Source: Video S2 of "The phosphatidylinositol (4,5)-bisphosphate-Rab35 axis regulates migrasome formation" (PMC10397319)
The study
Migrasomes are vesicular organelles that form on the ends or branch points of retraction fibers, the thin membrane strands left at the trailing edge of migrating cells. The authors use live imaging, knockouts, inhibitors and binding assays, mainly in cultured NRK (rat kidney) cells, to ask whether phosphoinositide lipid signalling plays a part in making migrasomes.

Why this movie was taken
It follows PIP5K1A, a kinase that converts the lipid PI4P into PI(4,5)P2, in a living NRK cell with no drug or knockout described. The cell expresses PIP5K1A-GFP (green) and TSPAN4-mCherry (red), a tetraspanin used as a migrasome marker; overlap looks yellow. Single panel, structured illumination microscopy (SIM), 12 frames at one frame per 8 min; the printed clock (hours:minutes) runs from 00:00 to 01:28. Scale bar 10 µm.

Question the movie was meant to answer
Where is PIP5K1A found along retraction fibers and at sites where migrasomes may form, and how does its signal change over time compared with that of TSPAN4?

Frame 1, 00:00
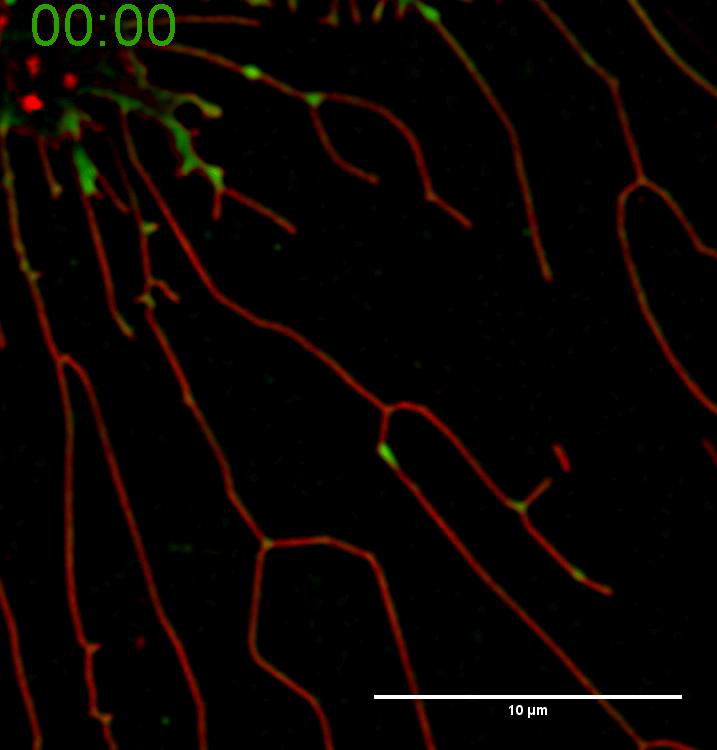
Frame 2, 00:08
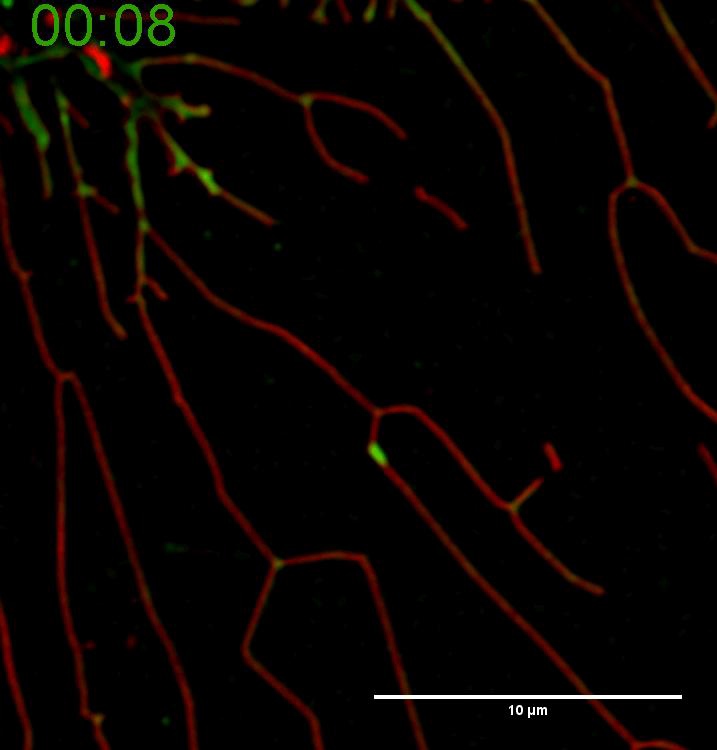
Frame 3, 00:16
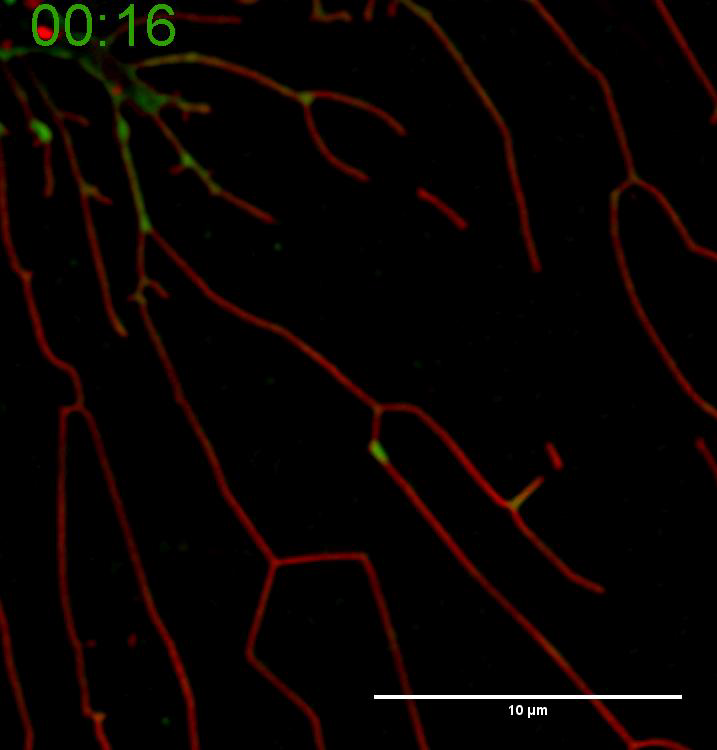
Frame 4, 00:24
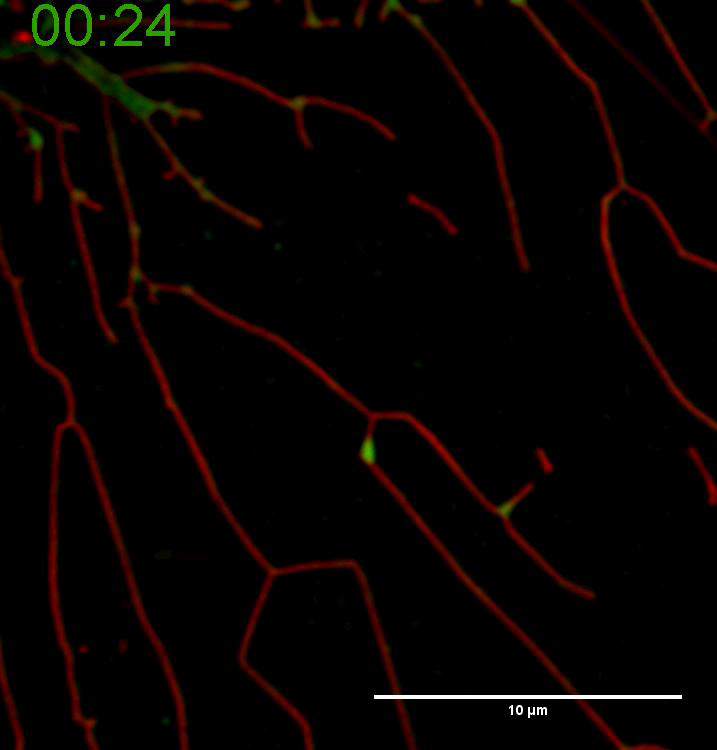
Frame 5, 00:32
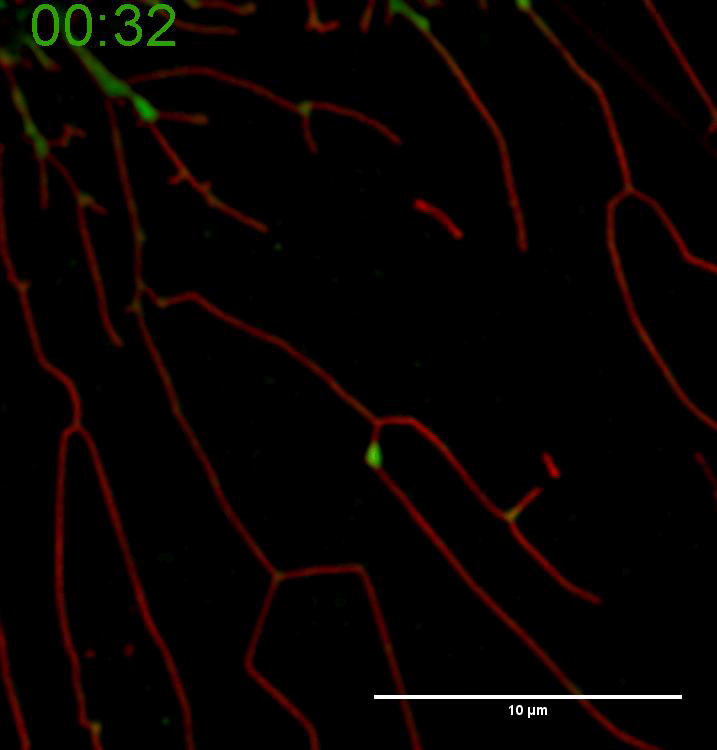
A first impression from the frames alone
PIP5K1A is concentrated at the future vesicle from the start, while TSPAN4 stays near fiber level for about an hour. Seen in frames: the kinase focus is already bright at 00:00. It swells from about 00:40 and is a ring from 01:04. TSPAN4 merely matches neighbouring fibers until about 00:56, is modestly enriched at 01:04, lapses, and follows most of the rim at 01:28. Established: tetraspanin domains stabilize migrasomes. Inference: the kinase, and probably its lipid product, marks the site before tetraspanin assembles. The clear lumen argues for kinase bound to membrane rather than trapped cytosol. The arrival of the kinase predates the recording, and this is a single vesicle.

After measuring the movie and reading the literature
Kinase gathers early; most spots never become vesicles
In the one vesicle seen forming, a lipid-making enzyme was concentrated about an hour before the tetraspanin marker clearly was, as the source paper already shows, but most other early spots of the enzyme in the same movie faded without making a vesicle.

What goes against the idea comes first. At 00:00 the movie shows many spots of the kinase PIP5K1A on the fibres: 40 by automatic detection, with some double counting. Only one became a ring-shaped vesicle in 88 minutes, and only one of the eight brightest; six of those faded and one was cut by the frame edge. A kinase spot is therefore not, by itself, a sign that a vesicle will form. Arrival of the kinase was not filmed, and no soluble marker or lipid probe is present, so recruitment and mechanism cannot be tested here.

For the one vesicle that did form (1 of 1), the first reader's description holds. The kinase is strongly concentrated from the first frame, 12 times the fibre median and then 18-31 times to 01:04, while TSPAN4 stays at 1.05-1.36 times, falls to 0.97 at 01:20 and reaches 1.86 only in the last frame. There is no clear step at 01:04. The swelling widens from about 0.5 to 1.26 um. TSPAN4 outlines it by about 00:40, so its enrichment lags, not its presence.

Fading and colour offset do not explain the lag. The last-frame rise is weaker evidence: relative to fading fibres TSPAN4 also rises at two other foci, by about 27% and 41%, against 92% at the vesicle, while green falls at all three. A focus change may contribute.

The kinase signal is solid until 00:48 and hollow by 01:20. The dark lumen supports membrane binding late. Early on, soluble protein in a thick junction, or blur, could contribute: simulated small shells partly fill, but red shows a dip when green does not.

Related markers show a similar order in both other movies opened, in hand-picked foci: PH in S1, with one of three foci ambiguous, and Rab35 in S5. A TSPAN4 ring with little PH in S1 is an exception.

The source paper already reports the main point. Its text says PIP5K1A-GFP precedes TSPAN4, and Fig. 1g is this very vesicle. Its inhibitor, knockout and mutant data address cause, and its Discussion names the kinase as likely trigger. The nearest independent paper found swellings low in TSPAN4 first in a study of 252 migrasomes. What is left is the fate count and the solid-to-ring change, each from a single movie. The finding is real, published, and of low novelty.

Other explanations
1) Volume effect: a thick junction holds more soluble GFP than a thin fibre. About 35% as a substantial part of the early signal. For: green is solid at 00:40-00:48 (0.99) while red dips (0.66-0.67); green foci are common at junctions and transient; PH and Rab35 also fill early swellings. Against: the final kinase signal is a rim with an empty centre.
2) Optical blur makes a small shell look solid. About 30%. For: simulated 550 nm shell gives centre/peak 0.1-0.6 depending on PSF. Against: red should then fill too, though its outline is asymmetric and may include fibre. Unresolved.
3) Bleaching, misregistration or display scaling causes the lag. Under 10%: ratios use fibres in the same frame; offset about 1 px.
4) Late TSPAN4 rise is a focus change. About 40%: green falls at all three foci and TSPAN4 relative to fibre rises at all three, most at the vesicle.
5) Kinase foci are common on junctions and unrelated to fate. About 30%. For: 39 of 40 detected foci made no ring. Against: this focus kept its brightness for an hour while most lost theirs within a few frames, and the movie is only 88 min.

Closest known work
PMC10397319 (source, opened): same vesicle, same order, same conclusion. Not found there: fate of the other foci, the solid-to-ring change.
PMC9950420 (opened at passages): nearest independent work; 252 migrasomes, swellings low in TSPAN4 first, TSPAN4 recruited later, some shrink back. Same TSPAN4 lag; uses FM4-64 membrane dye, no PIP5K1A in the passages returned.
PMC10120322, PMC7617726, PMC10698254, PMC12408842: abstracts or openings only, reviews.
Left as new: only the count of foci and the solid-to-ring detail, both from one movie.

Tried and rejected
A check failed on an argument; redone in a check. The ring-centre search that maximised the profile locked onto the rim in frames 6-9; redone in a check. That darkest-centre search gives a false dip in narrow blobs, so frames 4-5 are unused. Side-fork tracking in a check drifted; in a check it fades from 116 to 12 without swelling, with area never above 237 px. Several weak tracks in a check merge at shared junctions, so 40 overcounts independent sites; the 8 bright foci are the safer set. Debris dots are roughly steady, fluctuate and are probably not GFP, so were not used for bleach correction. S5 clipping is inferred from identical ratios at different sites; the check in a check was cut off in the output. The S1 'low' mask sometimes caught part of the vesicle and its TSPAN4 ratio reached 1.3 late.

